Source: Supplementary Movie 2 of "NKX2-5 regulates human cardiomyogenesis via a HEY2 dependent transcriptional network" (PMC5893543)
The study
The authors delete NKX2-5 in human embryonic stem cells, differentiate the cells into heart muscle cells, and compare them with cells that keep one working copy (the other carries eGFP), looking at markers, gene expression, electrical activity and contraction.

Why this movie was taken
It is an example of the bioengineered cardiac organoids used to measure mechanical function. Day 15 differentiated cells are mixed with collagen I and Matrigel and form a tissue around two elastic PDMS posts, which deform about 0.07 µm per µN. In the study, organoids matured for a further 13 days before analysis. The image is a single greyscale view with no labels: one dark tissue with two lighter rectangles, the positions of the posts. No fluorescent marker is described. The genotype of this example, any drug or stimulation, the frame interval and the scale are not stated.

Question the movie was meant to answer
Do the tissue and its supporting posts move over time, and if so how, so that force can be assessed from post position?

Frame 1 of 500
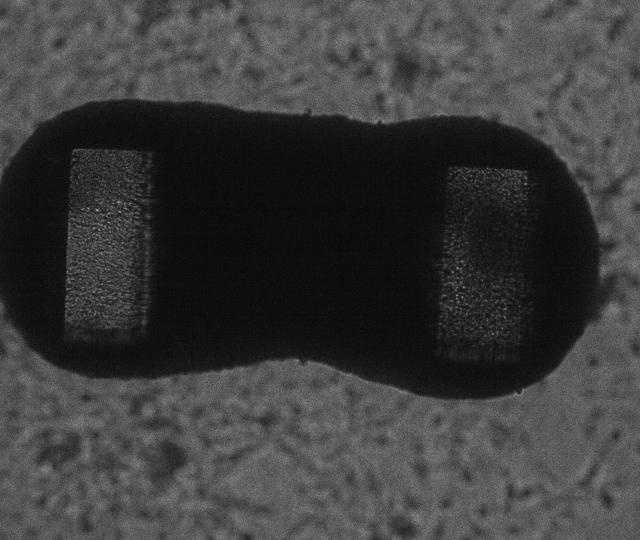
This is a small engineered heart muscle: stem-cell-derived cardiomyocytes, probably with some non-muscle cells, embedded in collagen I and Matrigel and anchored around two elastic posts. In such tissues, cells pull on the gel and compact it, and tension between the anchors favours alignment of the muscle along the line joining them. An action potential passing from cell to cell through gap junctions lets calcium in, triggers further release from the sarcoplasmic reticulum, and the sarcomeres shorten. Because the posts yield only about 0.07 µm per µN, the muscle shortens against a spring-like load, and post displacement reports force. The experiment asks whether that happens here and how; in the wider study, it tests how losing NKX2-5 affects contraction, though this tissue's genotype is not given.

The tissue has already compacted into one continuous, light-blocking body that encloses both posts and narrows between them, the shape expected where cells draw the matrix inward between fixed anchors. The light-transmitting posts give two clear position markers. A blurred strip along the inner side of one post may be its side wall, perhaps tilted by resting tension, but viewing angle could explain it too. One frame cannot show whether the muscle is relaxed or mid-beat, so this is only the reference position.

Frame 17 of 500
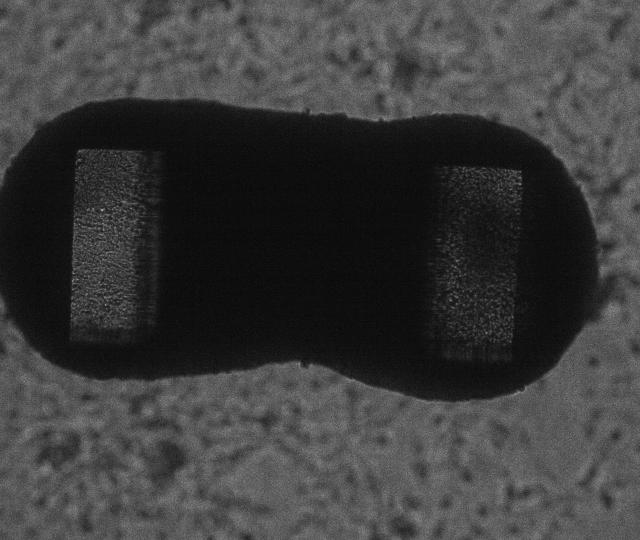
The muscle has begun a contraction: both posts are drawn toward each other while the surroundings stay put, so this is active shortening, not drift of the dish. The posts hold still until about frame 8, then move inward and are still creeping closer at the end, which brings them about 2.8% closer. The first frame therefore caught the tissue at rest.

The two posts move together, but that alone says little about how activation spreads, because one tissue strung between them pulls on both wherever it contracts. Better evidence is that the outline thickens along most of the length between the posts within a frame or two, and no stretch is first pulled thin by its neighbours. That fits cardiomyocytes activated nearly in unison, probably by an action potential passing through gap junctions, with calcium-triggered crossbridge cycling pulling on the matrix. The thickening, about 1.5% at the waist, is what tissue that keeps its volume should show.

The posts also seem to bend inward: the blurred strip on one's inner side widens, and the other's blur shifts from its outer to its inner side. At rest both strips faced the same way, so viewing angle probably contributed more to that blur than resting tension. Peak force cannot be judged yet.

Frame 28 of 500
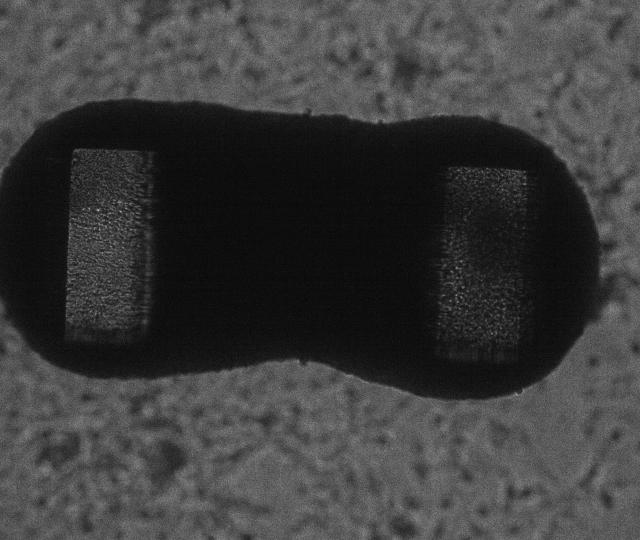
The muscle is now relaxing: the posts spring apart, having barely moved at first, so the previous frame lay close to the peak of this twitch. They recover about 2.4% of their spacing, some 85% of the shortening, and are still creeping outward at the end. Their blurred strips return toward the resting pattern, narrowing on one post and reappearing on the outer side of the other, which supports reversible bending. The waist also thins as the tissue lengthens.

Underneath, calcium is probably being pumped back into the sarcoplasmic reticulum by SERCA and out of the cells by sodium–calcium exchange, so crossbridges detach and the bent posts pull the muscle back to length. Recovery is more gradual than the rise, typical of heart muscle because calcium removal and crossbridge detachment take time. A return this large argues against lasting compaction or slippage, although the last 15% has still to come back. Peak post displacement can therefore report twitch force once scale is known.

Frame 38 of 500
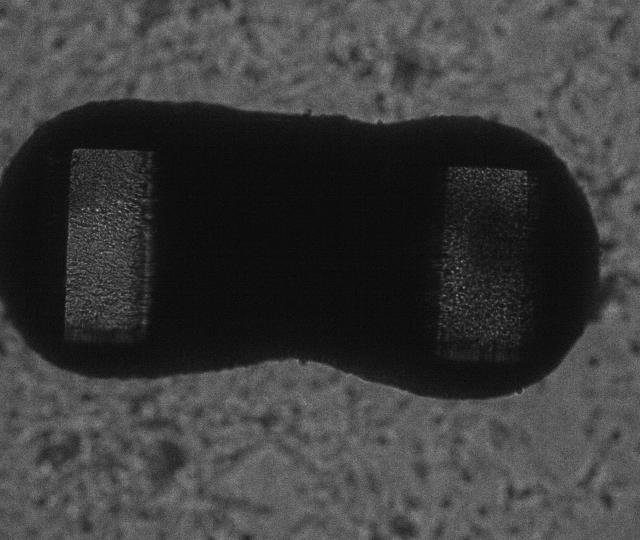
The muscle is finishing its relaxation and settling into the rest between beats. The posts creep outward by well under 1% of their spacing, mostly early in the interval, and then barely move. The clearest sign is at the post whose blurred strip lies on its outer side: that strip widens slightly toward its resting look, as expected if the last of the bend is coming out. The tissue outline hardly changes.

The slow tail probably reflects the last crossbridges detaching as calcium falls to its resting level, though viscous recoil of the collagen-rich matrix could produce the same creep, and post position cannot separate them. No new contraction starts, so the cells have not yet been activated again, whether by their own pacemaking or by a stimulus. This near-plateau gives the baseline from which twitch force is measured. Any steady resting tension would stay hidden in it, because the posts' unloaded position is never seen.

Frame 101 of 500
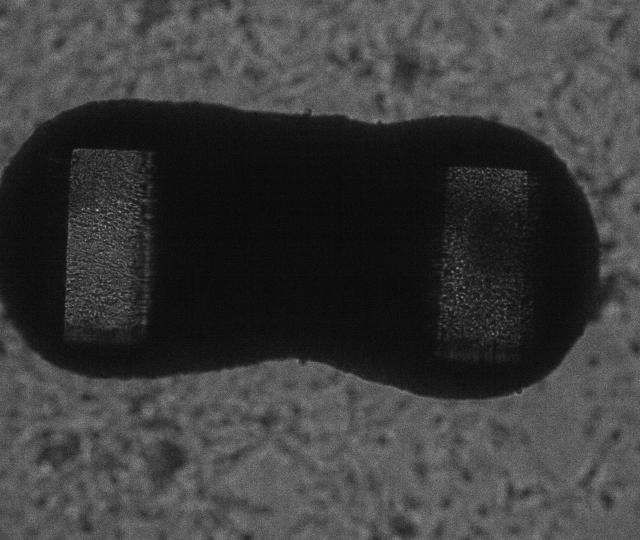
The muscle stays at rest throughout this interval, with no new twitch. Both posts and the tissue edge hold their positions apart from a last trace of outward creep, about 2% of the twitch, that fades by roughly frame 60. The slow tail of relaxation was therefore nearly over by the previous note. The whole visible contraction and recovery took about 30 frames, so this pause has already lasted roughly twice as long as the beat.

Calcium in the cardiomyocytes is probably at its resting level, with few crossbridges cycling. If the tissue paces itself, some cells may be slowly depolarising toward threshold; if it is paced externally, they are waiting for the next stimulus. Neither would move the posts. No part of the outline twitches on its own, which fits cells that fire together, although small contractions inside the opaque tissue could go unseen. The flat baseline also shows that passive drift is negligible on this timescale, so post displacement during a beat can be measured cleanly.

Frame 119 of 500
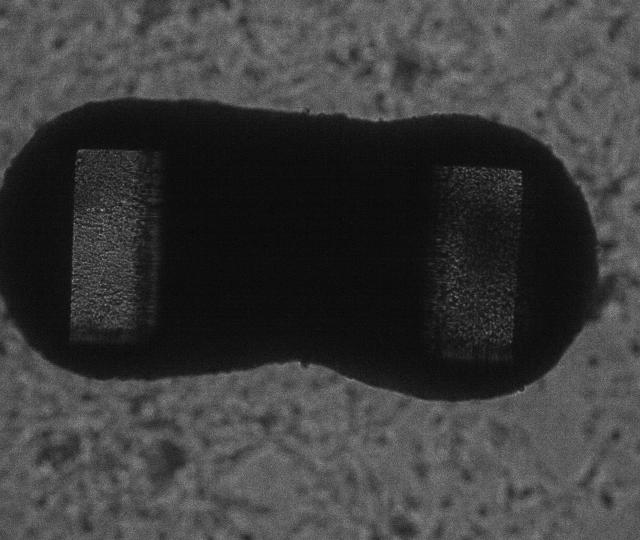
The muscle has fired a second twitch: after holding still for about the first half of the interval, both posts move inward together and are still travelling at its end, about 2.7% closer than at rest. This nearly matches the shortening seen in the first beat, though its peak has not been reached for certain. The posts' blur changes as before, the inner strip widening on one and the blur moving to the inner side of the other, so the same bending recurs with force. The waist again thickens slightly.

The onset comes about 102 frames after the first, so the muscle spends most of each cycle at rest. One interval cannot show whether this rhythm is regular, or whether it comes from the cells' own pacemaking or a stimulus. The long pause probably let the sarcoplasmic reticulum refill and ion channels recover, allowing a similar calcium release and similar force. The abrupt start, with no part of the outline thinning first, again fits rapid electrical spread through coupled cardiomyocytes, though the posts' moving together would not by itself show it.

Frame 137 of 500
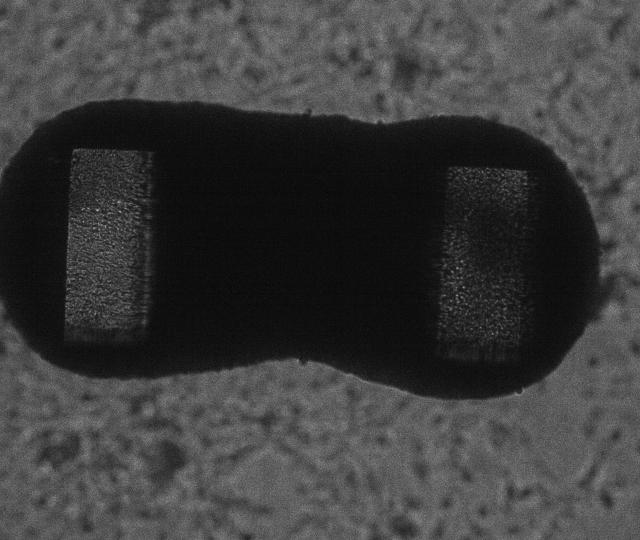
The muscle completes most of its second relaxation. Both posts barely move for the first few frames, so the twitch was already at or near its peak in the previous note. They then spring apart fastest over roughly the next six to nine frames and slow almost to a stop, recovering about 2–3% of their spacing. As the tissue lengthens its waist thins, one post's inner strip narrows, and the other's blur returns to its outer side.

This fast-then-slow recovery resembles the first beat. As calcium is cleared, crossbridges probably detach faster than they re-form, and energy stored in the bent posts and stretched matrix pulls the tissue back. The recoil weakens as the posts straighten, so the slowing reflects the load as well as calcium removal. Both posts recover together, with no visible pause or second shortening, so nothing suggests an early extra beat or a group of cells relaxing late.

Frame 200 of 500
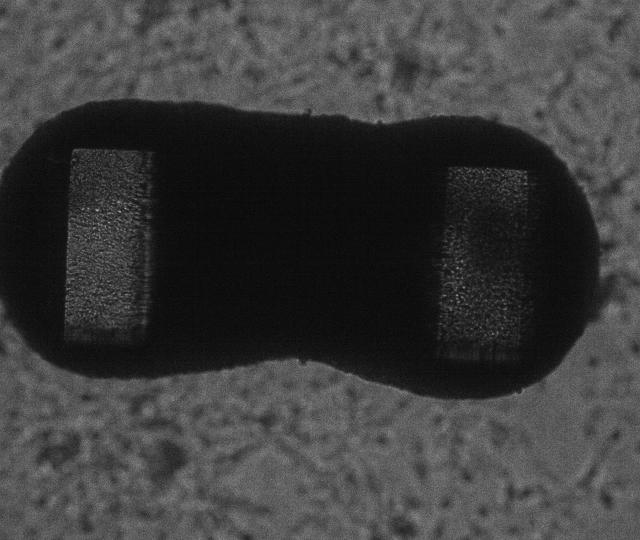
The muscle rests through this whole interval. Both posts, their blurred edges and the tissue outline hold position, so the second relaxation was essentially complete by the previous note and any remaining creep is too small to see. A twitch lasts about 30 frames, long enough that one could hardly have gone unnoticed here.

The absence of any extra beat suggests that no calcium released spontaneously from the sarcoplasmic reticulum was large or synchronised enough to trigger a contraction of the whole tissue. Small releases in single cells would not move the posts. Underneath, the calcium stores are probably refilled and the ion channels recovered, leaving the tissue ready to fire but not yet activated.

This second long pause resembles the first. If the roughly 100-frame spacing holds, the next twitch should come soon after this frame. Its timing will be the first real test of whether the rhythm is regular, though regularity alone would not separate intrinsic pacemaking from external pacing.

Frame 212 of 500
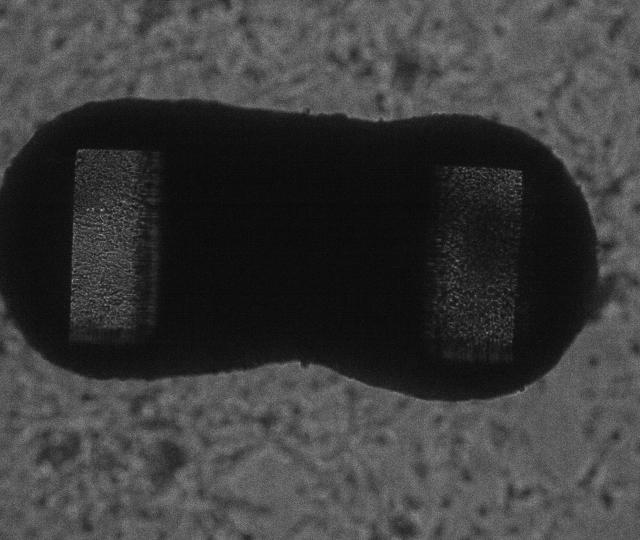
The muscle has fired its third twitch. Both posts hold still until about frame 204, then move inward together and are still travelling at the end, about 2.6% closer than at rest. Their blur shifts inward on both posts and the waist thickens, repeating the earlier pattern of bending and shortening.

Onset comes about 94 frames after the second twitch, against 102 for the first spacing. The beat arrives roughly when predicted, but the two intervals differ by about 8%, which is more than the error in placing onsets. The rhythm is therefore only approximately regular. Steady external pacing would give equal spacings, so a group of pacemaking cells fits somewhat better, although two intervals are few.

The climb to this point takes about eight frames without a visible step, as expected if calcium release is nearly synchronous and crossbridges recruit progressively against posts that resist more as they bend. Similar shortening each time suggests that calcium stores recover between beats, though the peak is still to come.

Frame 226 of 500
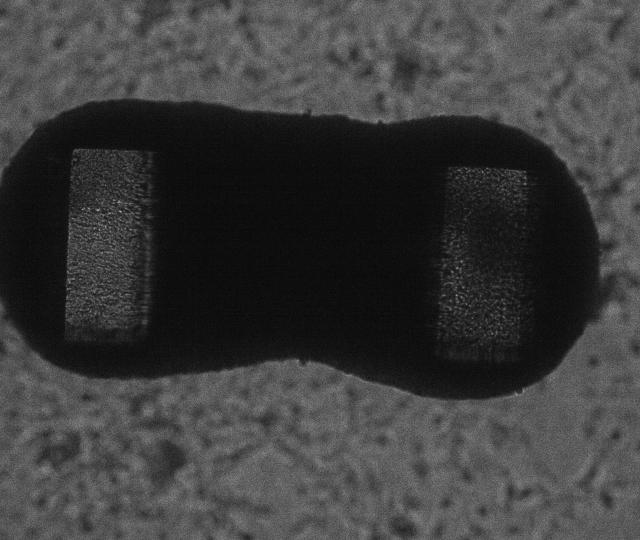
The muscle passes the peak of its third twitch and gives back most of its shortening. The posts still gain the last tenth or so of their inward movement, peaking near frame 215 at about 2.8%, and by frame 217 are back where they stood at the previous note. They then part together, fastest around frames 218–222, and are slowing by the end with only about 0.3% left to recover. The waist thins, one post's inner strip narrows and the other's blur returns to its outer side, so the bend comes out as before.

The peak is rounded, not a plateau: it is the short moment when crossbridge attachment and detachment probably balance against the bent posts. Relaxation then takes over as SERCA and sodium–calcium exchange lower calcium. The three beats reach peak shortening within about half a percent of one another and relax over the same number of frames, which suggests that calcium release and clearance are reproducible from beat to beat, with no sign of fatigue or growing residual tension so far. A small remaining creep could still follow.

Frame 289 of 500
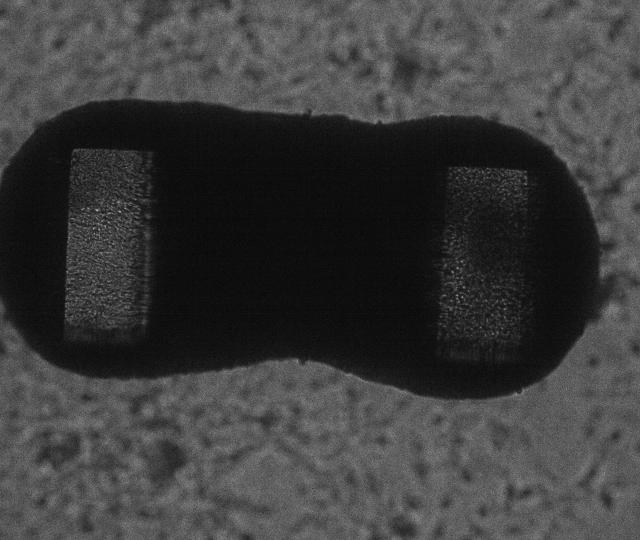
The muscle completes its third relaxation and then rests. The posts creep outward by well under 1% of their spacing, apparently within the first ten frames or so, and then both hold still along with the tissue edge. This is the small tail the previous note allowed for, and as before, late crossbridge detachment and viscous recoil of the collagen-rich matrix could both contribute.

No extra beat appears, and a twitch of about 30 frames would have been hard to miss. The tissue is therefore electrically quiet as a whole, or at least produces no activation strong enough to move the posts. It settles without visible residual shortening, which suggests that calcium falls far enough between beats for force to return to the same baseline each time. The posts' unloaded position is still unknown, so steady resting tension remains unmeasured. With the third onset near frame 204, a spacing of just under 100 frames would put the next twitch around frame 300.

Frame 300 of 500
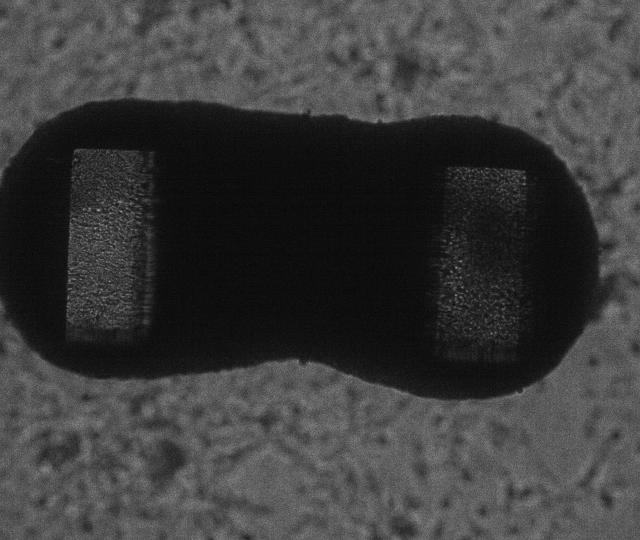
The muscle is just starting its fourth twitch. Both posts hold their resting positions through about frame 298, then have moved inward together by frame 300, bringing them about 0.7% closer, roughly a quarter of the shortening reached in earlier beats. This frame therefore catches the early rise of force, when calcium is probably still climbing in the cardiomyocytes and crossbridges are only beginning to load the posts. The bend is starting too: one post's inner strip widens slightly and the other begins to blur on its inner side, while the waist has barely changed.

Onset comes about 94 frames after the third, equal to the spacing before it, so the rhythm has steadied after a first interval of 102. Its source, intrinsic pacemaking or external stimulus, is still open. The two posts start within a small fraction of a frame of each other. That shows they share the tension of one tissue and does not time the spread of activation, but no local twitch of the outline precedes the beat, so no region visibly contracts ahead of the rest.

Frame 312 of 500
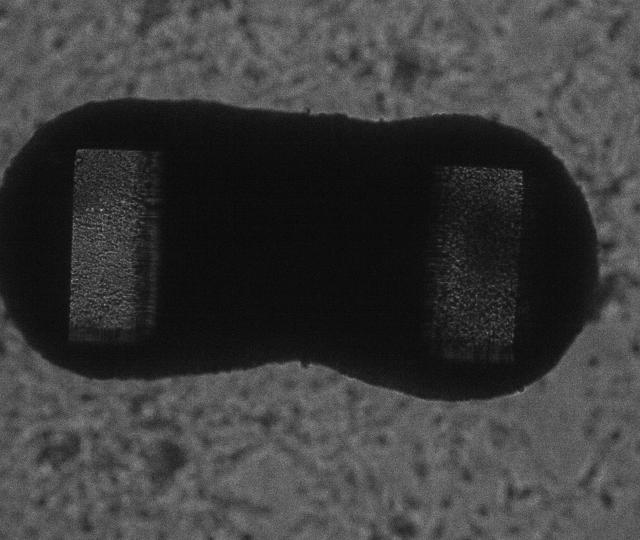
The muscle reaches the peak of its fourth twitch and begins to relax. Both posts keep moving inward, fastest up to about frame 303, then ever more slowly to a rounded peak near frame 309, about 2.8% closer than at rest. By frame 312 they have already parted again, giving back nearly a fifth of the shortening. Near the peak one post's inner strip is at its widest, the other is blurred furthest inward, and the waist is slightly thicker; all three start to reverse by the end.

Force thus takes about ten to eleven frames from onset to peak, as in the earlier beats. The slowing before the peak probably reflects crossbridge recruitment levelling off while the bending posts resist more. There is no real hold: active force balances post recoil only briefly, and then recoil wins. Calcium inside the cells has probably been falling for some time, since in heart muscle generally force lags the calcium signal. The peak matches earlier beats to within about half a percent, which again suggests repeatable calcium release.

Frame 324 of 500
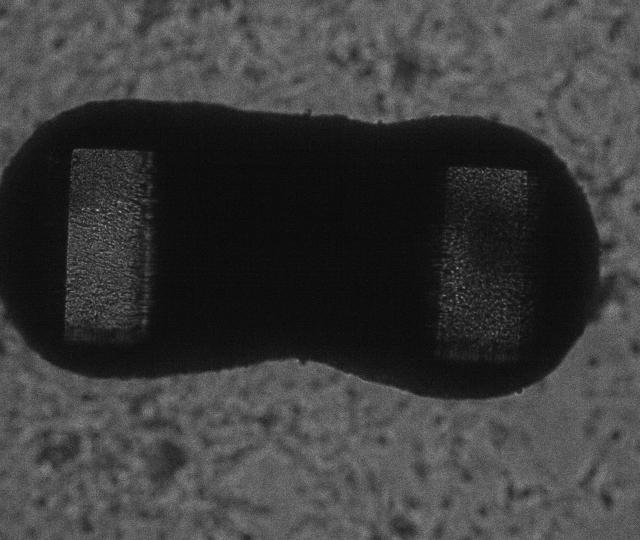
The muscle carries on relaxing from its fourth twitch, giving back most of its remaining shortening. The recoil is already fast at the start, stays fast up to about frame 318 and then slows to a creep, regaining roughly 2.2% of the posts' spacing. The waist thins, one post's inner strip narrows and the other regains blur on its outer side, as the bend comes out.

The steepest recoil falls about 15 frames after onset, and half the shortening is gone about 16 frames after onset, the same as in the first three beats. Contraction and relaxation therefore keep one time course, suggesting that calcium clearance and crossbridge detachment are as repeatable as calcium release. Both posts recoil together without a pause, so no early extra beat is evident. About 0.1% of shortening remains, so this frame is not yet a secure resting baseline.

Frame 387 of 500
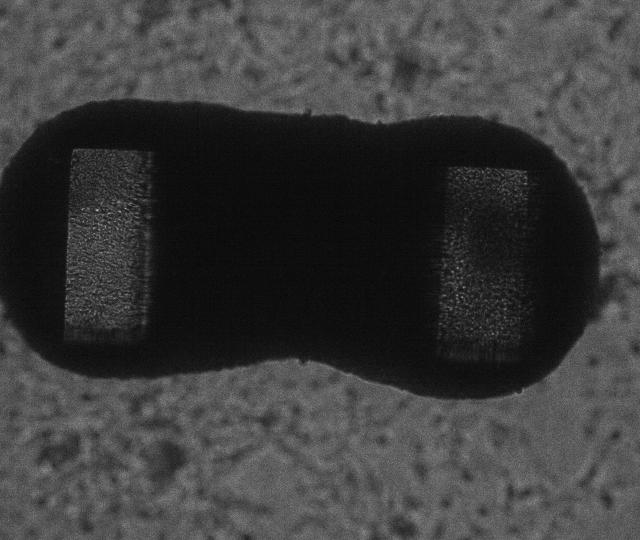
The muscle finishes its fourth relaxation and rests. The posts part by only a trace more, about 0.1% of their spacing and mostly within the first ten frames or so, seen mainly as slightly wider blur on the outer side of one post. After that, both posts and the tissue edge hold still. The small shortening left at the previous note was therefore a relaxation tail and not lasting tension or slippage of the tissue on its posts.

Four beats have now returned to the same resting position, so calcium in the cardiomyocytes probably falls far enough each time to release nearly all the twitch force. Again no extra beat interrupts the pause, which argues against early or disorganised firing strong enough to move the whole tissue. Onsets near frames 204 and 298 put the next twitch at about frame 392, so the tissue is probably close to its next activation, although nothing in its mechanics shows this yet.

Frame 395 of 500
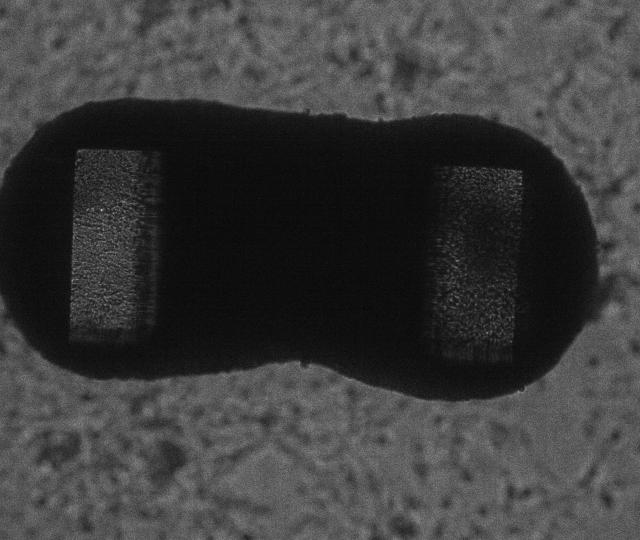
The muscle fires its fifth twitch, and by the end of the interval it has built about nine tenths of its usual shortening. The posts start inward almost as soon as the interval begins, at about frame 388, and finish roughly 2.5% closer, still edging inward, so the peak lies ahead. The inner strip widens on one post, the other loses its outer blur and gains an inner one, and the waist thickens, so force is again bending the posts as crossbridges form.

This onset comes about 89 frames after the fourth, against 94 for the two spacings before it and 102 for the first, so the beat arrives four or five frames earlier than a repeat of the last interval would give. Spontaneous pacemaking varies like this as cells reach threshold a little earlier or later, and the timing leans toward an intrinsic rhythm. Each rise of force takes the same number of frames, so unsteady frame timing is an unlikely cause. Despite the shorter rest, shortening follows the same course as before, suggesting that calcium stores had largely recovered.

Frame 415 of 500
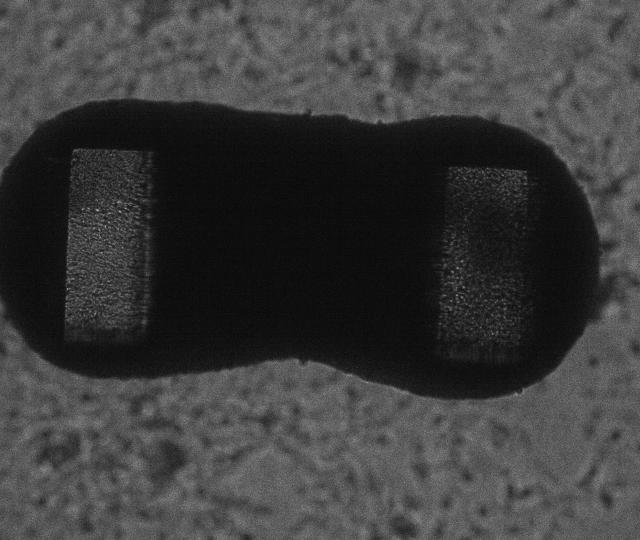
The muscle tops out its fifth twitch and relaxes. The posts first edge inward by the last tenth of the shortening, peaking near frame 398 at about 2.8%, the same as in earlier beats. They then part together, fastest around frames 401–406, and only creep by the end, with less than 0.1% still to recover. As the bend comes out, one post's inner strip narrows, the other's blur returns to its outer side, and the waist thins.

Half the shortening is gone about 16 frames after onset, as in every earlier beat, even though this beat came slightly early. Whatever made it early therefore seems to have changed when the cells fired but not how they contracted or relaxed. Calcium removal and crossbridge detachment probably ran at their usual pace, with the bent posts restoring length. Both posts recover without a step or pause, so no second activation interrupts the relaxation. A small tail of shortening still remains.

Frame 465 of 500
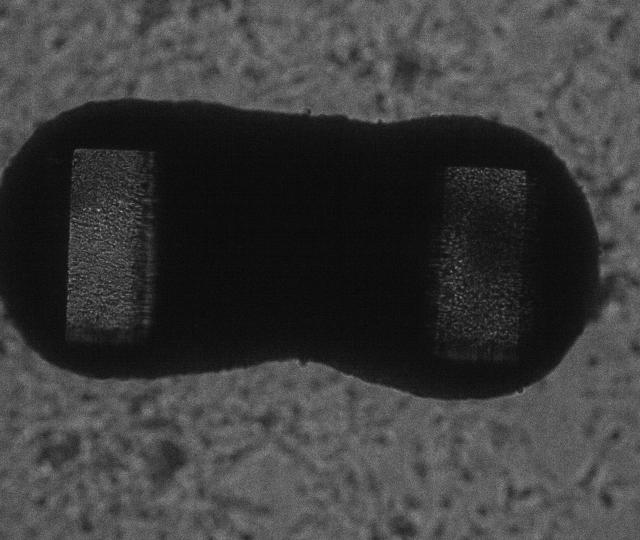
The muscle settles after its fifth relaxation and then starts a sixth twitch, clearly early. The posts part by a trace more, mainly within the first ten frames or so, and rest through about frame 463. By frame 465 both have moved inward by roughly 0.7% of their spacing. One post's inner strip widens and the other gains inner blur, while the waist has barely changed. This resembles the first two frames of force build-up in the fourth beat, as crossbridges begin to form.

The onset lies only about 75 frames after the fifth, against 89–102 for earlier spacings, so calling the rhythm regular no longer holds. Uneven frame timing is an unlikely explanation, since every twitch so far has lasted the same number of frames. This argues against steady external pacing and favours spontaneous firing; cultures of human stem-cell-derived cardiomyocytes do show beat-to-beat variability when left unpaced (PMC6773847). Pacemaking cells may be depolarising faster, or this may be a single premature beat. The posts were back at rest first, so the early firing follows mechanical recovery. Peak force, not yet visible, will show whether the shorter rest limited calcium release.

